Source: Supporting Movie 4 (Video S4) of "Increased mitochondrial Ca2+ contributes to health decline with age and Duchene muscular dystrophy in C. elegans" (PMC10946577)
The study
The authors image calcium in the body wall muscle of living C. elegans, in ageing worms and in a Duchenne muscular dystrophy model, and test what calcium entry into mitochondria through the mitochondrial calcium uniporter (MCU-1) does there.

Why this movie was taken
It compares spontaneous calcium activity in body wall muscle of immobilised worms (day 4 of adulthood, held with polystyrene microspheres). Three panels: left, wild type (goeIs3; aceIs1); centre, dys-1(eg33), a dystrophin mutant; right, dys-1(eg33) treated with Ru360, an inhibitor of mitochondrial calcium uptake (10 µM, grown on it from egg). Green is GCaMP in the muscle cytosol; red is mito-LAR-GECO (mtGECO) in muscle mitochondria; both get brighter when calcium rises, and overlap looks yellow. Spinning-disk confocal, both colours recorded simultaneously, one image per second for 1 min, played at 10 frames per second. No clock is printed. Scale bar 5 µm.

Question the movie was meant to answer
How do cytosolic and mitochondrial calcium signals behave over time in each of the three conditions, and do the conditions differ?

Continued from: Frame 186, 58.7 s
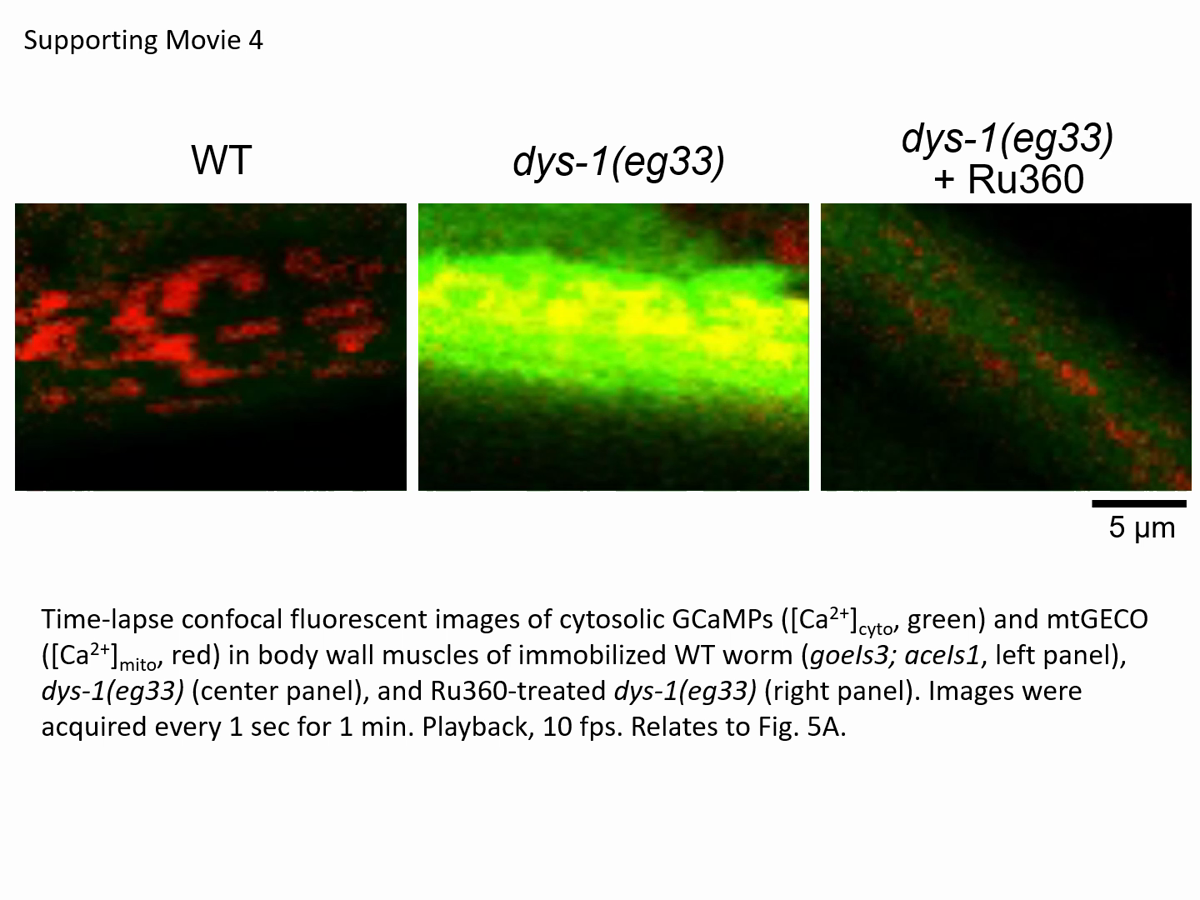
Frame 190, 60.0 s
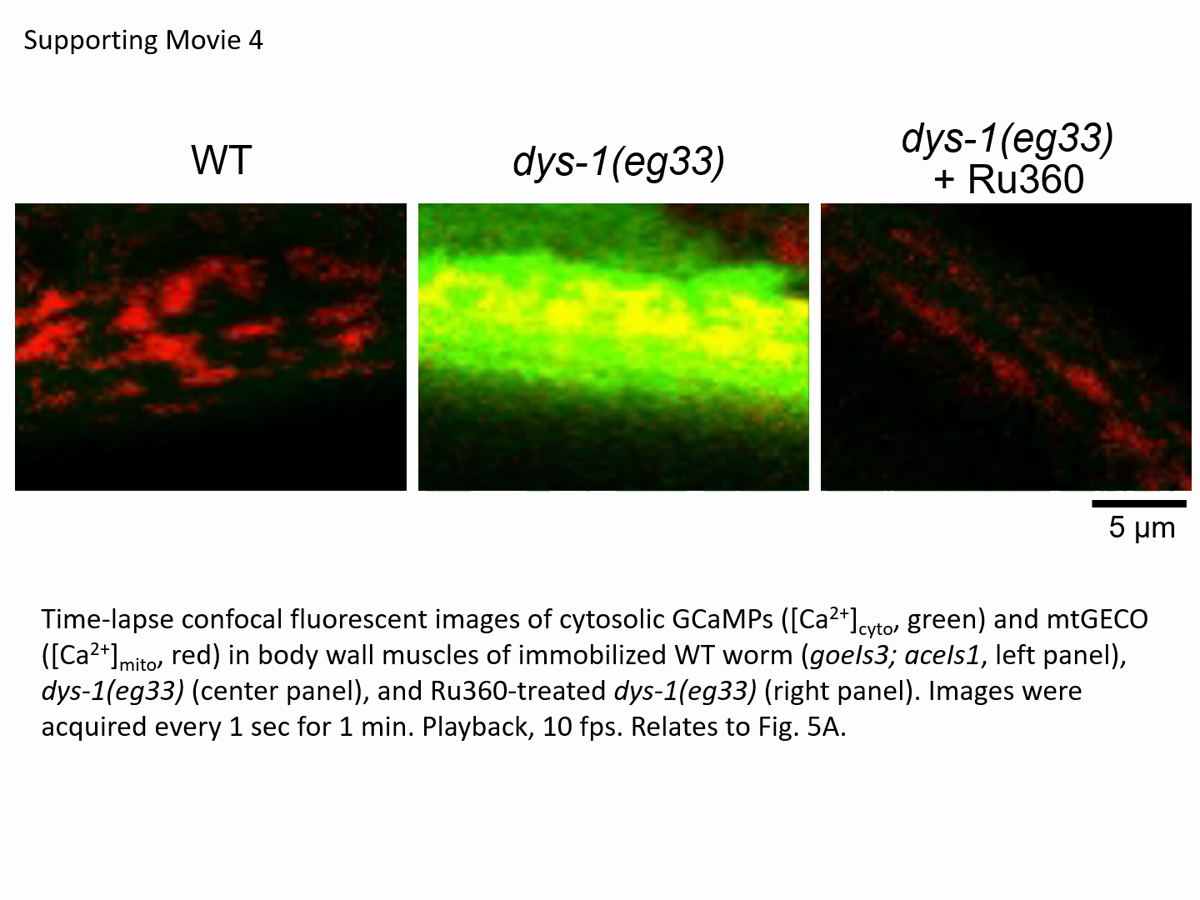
The Ru360-treated dys-1 muscle does not reach full rest; its panel also starts again. The GCaMP haze, which had been fading over many seconds, vanishes at one step, and the two sharper mitochondrial rows are those of the opening image. Its last true state is a cytosol still well above opening rest, about 12 s after its third peak, over mitochondria with no visible load. Wild type likewise repeats its opening seconds, including the small settling of GCaMP.

Untreated dys-1 keeps its plateau only in the sense that its last picture, taken by 58.7 s, is held to the end. That picture shows a high cytosol about 27 s after onset, in a muscle still shortened.

The reliable contrast is thus brief wild-type transients that each add calcium to a slowly emptying matrix; an uncleared dys-1 rise with sustained contraction over a loaded matrix; and repeated, slowly recovering rises over weak, unchanging mtGECO with Ru360. One cell per condition makes this suggestive only.

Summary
Body wall muscle contracts when depolarisation admits calcium and the sarcoplasmic reticulum releases more; pumps then restore rest, and mitochondria can take up calcium through MCU-1. At 0 s all three muscles had low cytosolic calcium, but mtGECO was moderate to strong in wild type, strongest in dys-1 and weak with Ru360. Wild-type muscle fired abruptly at about 13.7, 27.9, 44.4 and 57.8 s and cleared the first three rises within about 4 s. Its mitochondria gained calcium at each and lost it slowly, so mtGECO at cytosolic rest climbed by nearly half between the first and fourth events. Untreated dys-1 stayed quiet until 31.7 s, then built over several seconds to a plateau that never cleared, while the visible muscle shortened by about 12%. Ru360-treated dys-1 rose at about 20, 33 and 46 s and declined slowly each time, never fully regaining its opening rest, with no mitochondrial loading. The wild-type panel restarts at 58.7 s and the Ru360 panel at about 59.7 s, so apparent recoveries there are not real.

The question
The movie largely answers this for these three cells. Cytosol: wild type gives brief transients with full recovery (rest at 26, 42 and 56 s); untreated dys-1 gives one prolonged rise (31.7 s to at least 58.7 s); Ru360-treated dys-1 gives repeated, slowly recovering rises (still about half its peak at 27.9 and 54.9 s). Mitochondria: wild-type mtGECO follows each transient and outlasts it (compare 12.7 with 18.4 s, and 27.0 with 42.5 s, when GCaMP is low). With Ru360 it rises no more than the surrounding cytosol, as expected from MCU block. In companion movies, wild type shows similar retained gains, whereas mcu-1 mutants and Ru360-treated wild type do not. In dys-1 the matrix starts high and steady, but overlap and near-clipping after 31.7 s hide any further uptake. Level differences between panels could partly reflect sensor expression, and one cell per condition cannot establish a rescue.

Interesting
First, untreated dys-1 muscle stayed shortened as long as its GCaMP stayed high. This could be failed clearance or sustained excitation; dystrophin-complex mutants are reported to have prolonged excitation with mislocalised SLO-1 channels (PMC2788698). Confidence is high for the shortening and low for the cause. Voltage recording, or silencing motor neurons during a plateau, would separate them.

Second, wild-type and Ru360-treated muscles rose every 13 to 17 s, and a probable neighbour brightened and dimmed with the Ru360-treated cell. A shared motor drive or gap-junction coupling, known between these cells (PMC3793928), could explain this. Confidence is moderate for the timing and low for the source. A membrane marker and innexin mutants would test it.

Third, the wild-type matrix accumulates calcium because its efflux is slower than the interval between transients. Confidence is moderate: the gain survives comparison at equal GCaMP and is absent with Ru360, but focus changes affect single mitochondria. A calcium-insensitive matrix reference and a longer recording would show whether it levels off.

